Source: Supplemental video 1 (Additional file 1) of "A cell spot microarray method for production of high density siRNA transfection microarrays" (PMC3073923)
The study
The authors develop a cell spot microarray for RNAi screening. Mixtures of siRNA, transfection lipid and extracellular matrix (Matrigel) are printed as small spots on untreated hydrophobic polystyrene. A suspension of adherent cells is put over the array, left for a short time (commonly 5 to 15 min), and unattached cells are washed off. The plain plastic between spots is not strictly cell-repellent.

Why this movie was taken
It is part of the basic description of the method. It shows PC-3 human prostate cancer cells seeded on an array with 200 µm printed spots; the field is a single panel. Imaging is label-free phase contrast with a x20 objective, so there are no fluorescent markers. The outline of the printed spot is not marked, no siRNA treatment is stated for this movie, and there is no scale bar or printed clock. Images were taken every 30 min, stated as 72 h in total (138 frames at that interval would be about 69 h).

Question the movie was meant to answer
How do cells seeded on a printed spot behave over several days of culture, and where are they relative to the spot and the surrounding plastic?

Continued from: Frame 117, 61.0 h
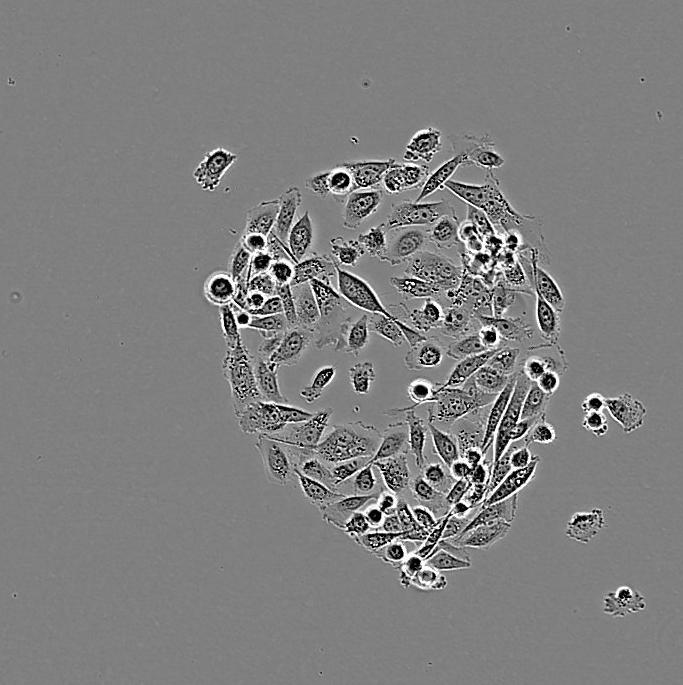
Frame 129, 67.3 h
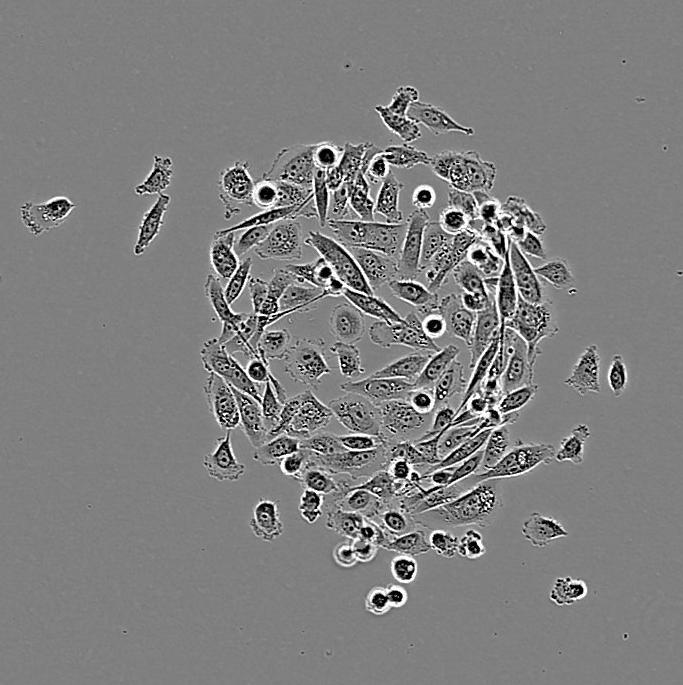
The plastic is becoming a second habitat for these cells: roughly seven lie clear of the patch at 61.0 h, but about twice as many do by 67.3 h. Outward crawling and division both contribute. Just beyond the upper border a cell rounds by 64.6 h and at 65.7 h is a dumbbell with a clear cleavage furrow, two touching daughters at 66.2 h and two spreading cells by 67.3 h, so cytokinesis is caught directly and off the spot. Beyond the upper-left border, a sphere beside a spindle at 63.1 h gives a pair by 63.6 h; the pair and its neighbour then flatten and disperse away from the patch, so I overstated fragile adhesion on plastic; detachment was not typical. Round cells and pairs beyond the lower border have yet to spread.

Most cells still stay on the spot. Spindles on the right align into a long bundle, probably through crowding and shared traction, while cells partly fill the central gap. The long central cell broadens again but keeps its axis. A cell beside it rounds by 65.2 h and is probably two small bodies by 67.3 h. Two other spheres stay unsplit throughout: a small one right of the middle, which only briefly turns oval, and one on the upper rim, round since about 60 h. Weak attachment or mitotic delay remains possible for both. The upper-right clump only partly loosens.

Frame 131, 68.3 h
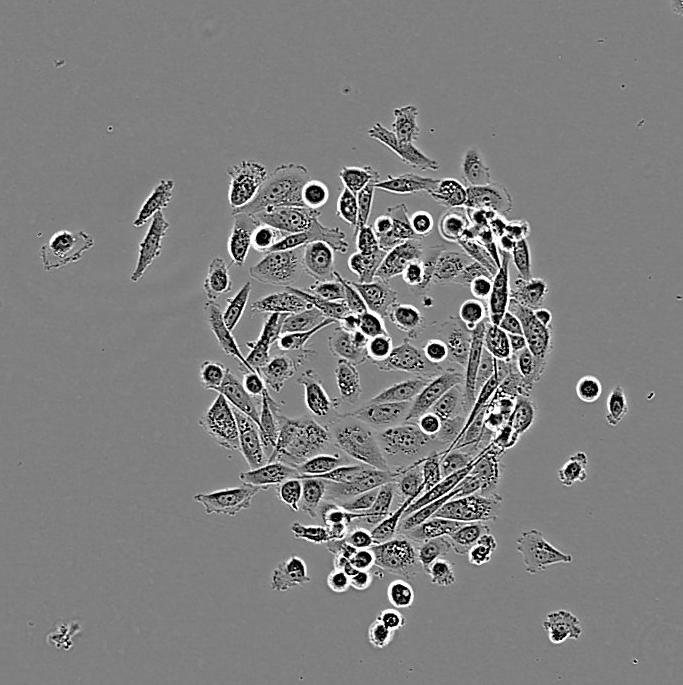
Adhesion is being released cell by cell, even in cells that held it longest. The long central cell and the spindle aligned behind it are still stretched at 67.8 h, but by 68.3 h two compact bodies lie in their place, one trailing a thin process, so contractile retraction took under half an hour. On the plastic, a fan-shaped cell narrows to a body with thin retraction fibres, then becomes a smooth sphere. Mitotic entry is plausible for these cells, though none has split. Spheres in the upper half also persist, the one on the rim unsplit now for about eight hours.

One rounded lower-border cell is replaced by two side-by-side ovals at 68.3 h, a probable division. The two bodies beside the long cell remain bright and unspread, leaving that suggested division uncertain.

Near the upper rim, one of three outlying cells leaves its partners and crawls back to the border, so exchange with the plastic remains two-way. After nearly three days, most cells still occupy the spot.

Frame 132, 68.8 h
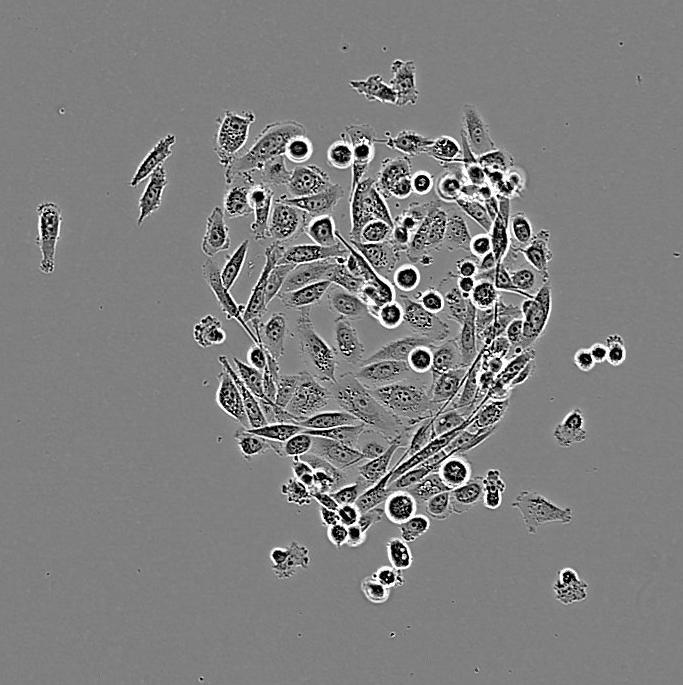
Mitosis continues to the end on both surfaces. Off the spot, the former fan-shaped cell that had rounded into a smooth sphere by 68.3 h is now two small, touching spheres beside a neighbour, which supports mitotic entry there. On the patch, a sphere with a small bleb, in the right half of the central area, is likewise replaced by two. More cells may be following: an oval cell near the middle and two broad, granular cells at the lower border become bright spheres within half an hour, as expected when a cell disassembles adhesions and stiffens its cortex for mitosis, though detachment could look similar.

The long central group behaves differently. One member again stretches into a club-shaped body with a long, thin tail, so I overstated its release; this looks more like retraction with a still-anchored rear. The far-left outlying cell changes from a fan to a spindle, so the plastic still supports polarised spreading. Most cells remain within the patch, which retains them well but not absolutely.

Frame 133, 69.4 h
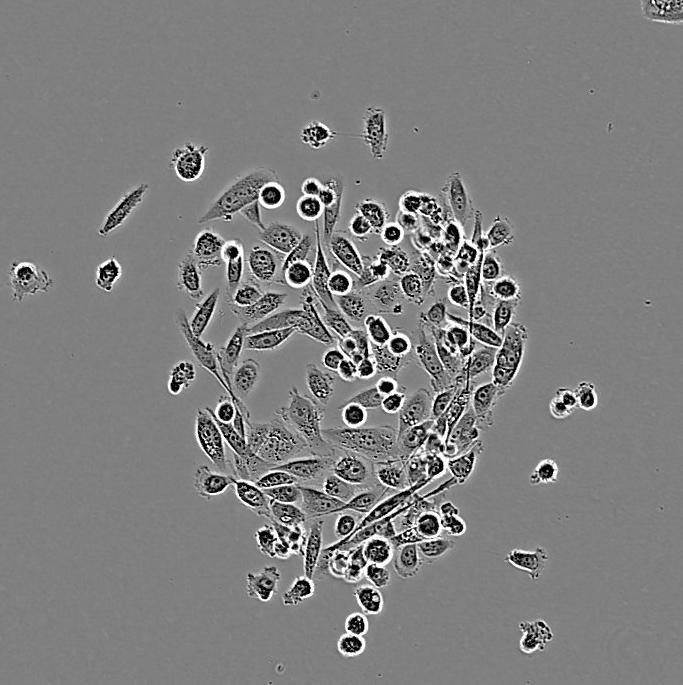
Mitosis continues among the central cells, and rounding spreads to their neighbours. The sphere just below the middle has become two small touching spheres, as expected of division, while the flat cell beside it, after the field shift is allowed for, has itself become a smooth sphere within half an hour. Two more ovals above also round up, and a sphere near them lengthens, perhaps into anaphase, though blebbing could look similar.

The long club-shaped cell has lost its tail, and a cluster of small spheres sits where its body was. Its rear anchorage has therefore probably failed; crowding hides whether it also divided. The two rounded lower-border cells have not split, and one has a weaker halo, so my suggestion of mitosis there remains unsupported.

Two spread cells at the upper rim contract into the clump beside them. On the plastic, an outlying pair separates but stays linked by a thin thread, probably a retraction fibre, and the far-left spindle becomes a fan again, so polarity there stays unstable.

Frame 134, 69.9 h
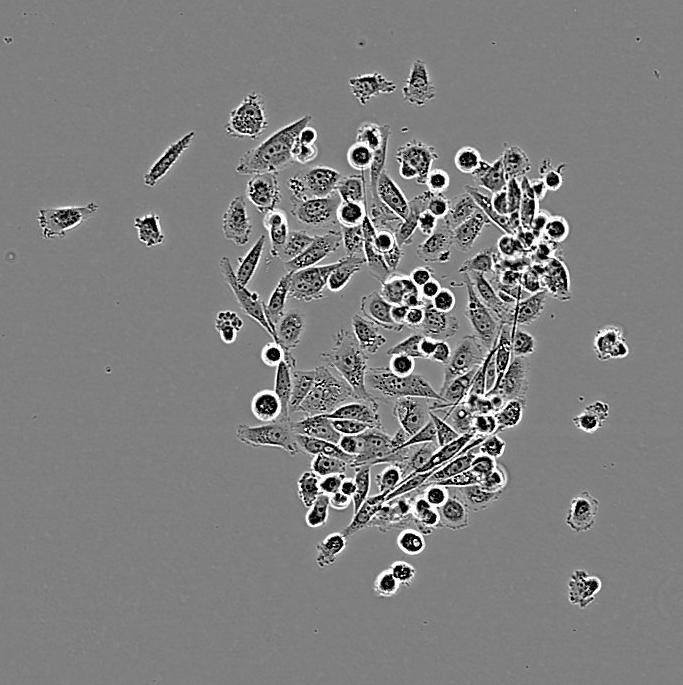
Division continues on the spot while adhesion turns over along its rim. The oval cell near the middle that had lengthened by 69.4 h is replaced by two small, touching spheres, with its round neighbour still whole beside them, so late mitosis now explains it better than blebbing. At the upper-left border, the sphere against a broad spindle likewise becomes two smaller bodies; it had been round on that rim since about 60 h, so this looks like division after more than nine hours of rounding, which favours mitotic delay over weak attachment for that cell. Just below the middle, the presumed daughters stay paired, and one loses much of its halo, consistent with early respreading. A broad oval on the left border has become a large sphere, perhaps entering mitosis; two spheres above the centre stay unsplit.

The upper-right clump partly opens as members flatten, but cells farther down that rim contract into a new tight mass, so cohesion and traction again shift locally. On the plastic, the linked pair loses its thread and both cells stay spread, while the far-left fan elongates again. Most cells remain within the patch.

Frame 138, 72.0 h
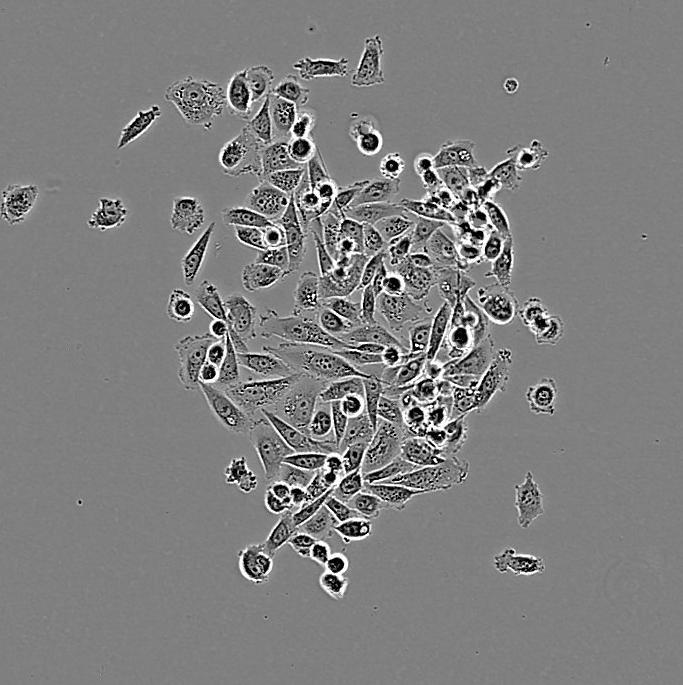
After three days the spot cells are still dividing, and most daughters respread quickly. The left-border sphere stays whole through 70.9 h and is two smaller spheres by 71.5 h, so its rounding was mitotic entry. Just below the middle, another sphere is a pair at 70.4 h and has largely flattened by 70.9 h. The presumed daughters at the upper-left border flatten by 71.5 h, supporting that division. Near the upper-right clump, a sphere gives a pair by 70.9 h. Of the two spheres above the centre, one probably becomes a ragged pair; a third near the upper rim remains whole.

The central cluster mostly opens as its members spread and narrow the remaining gap, while the lower-right spindle bundle partly gives way to broader cells. Tight clumps persist along the right border, where crowding or cohesion probably limits spreading.

On the plastic, the far-left cell rounds and respreads, and two upper cells touch then separate. The spot therefore retains most cells without confining them.

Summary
PC-3 cells captured by a printed matrix spot spread, crawled and multiplied, mostly on that spot. At 0 h about 40 cells, mostly round, formed a patch. About half showed spread margins by 0.5 h, probably through integrin binding to Matrigel, and polarised crawling was visible within two hours. Traction and cohesion then competed: clumps opened by 18.9 h, and new ones formed by 28.4 h. Numbers changed little until about 28 h, then reached roughly 70 by 37.8 h and probably passed 100 by 59.9 h. The first clear division came at the upper border at 39.4 to 40.5 h, as a spread cell became a sphere, then a pair that respread. Others followed inside the patch from 47.8 h and on the plastic from 48.9 h, and one cleavage furrow was caught on the plastic at 65.7 h. One central cell stayed spread almost in place from about 12 h past 40 h while neighbours moved around it. Border cells repeatedly aligned along the rim. Cells crawled on the plastic from about 44 h, and divisions there added to those outside. By 72 h crowded cells had narrowed the central gap.

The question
The movie answers this partly. Cells remain mainly where they were first captured: the patch at 0 and 47.3 h has nearly the same width, and at 72 h most cells still lie within or contiguous with it. The plastic is permissive, however. A few cells lie outside at 47.3 h, about fourteen at 67.3 h and a similar or slightly larger number at 72 h, when the patch itself is about 30% taller than at 9.5 h, reaching farther at its upper-left and lower ends, and slightly wider. Exchange runs both ways. The spot is inferred from cell position, because its outline is unmarked and there is no scale, so the movie cannot show how precisely the cells follow the 200 µm print.

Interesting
1. Growth lags for over a day, then accelerates. Recovery from detachment, or stress from lipid-siRNA complexes, could delay the cycle. I am fairly sure of the lag, not its cause. A FUCCI cell-cycle reporter on spots with and without lipid or siRNA would test it.

2. Some cells stay round for hours and end differently. One on the upper rim was round from about 60 to 69.4 h, then gave two bodies that flattened by 71.5 h; two others, round from about 52 h, gave way to small, partly blebbing bodies at 57.8 and 58.3 h; a small one right of the middle stayed round from about 59 h to the end. In drug-arrested cells, slippage out of mitosis and death compete (PMC3006339), and detaching cells also round (PMC10165398). Mitotic delay fits the first; for the others my confidence is low. H2B-GFP imaging with a spindle-checkpoint inhibitor would separate these.

3. Cells gather and align at the rim around a sparser centre (56.2 and 67.3 h), whereas the farthest crawler on plastic repeatedly reversed polarity. The adhesive edge may guide traction, or matrix may have dried into a ring. The pattern is clear, the mechanism uncertain. Laminin staining, traction-force imaging and sharp-edged uniform laminin patterns would distinguish these.

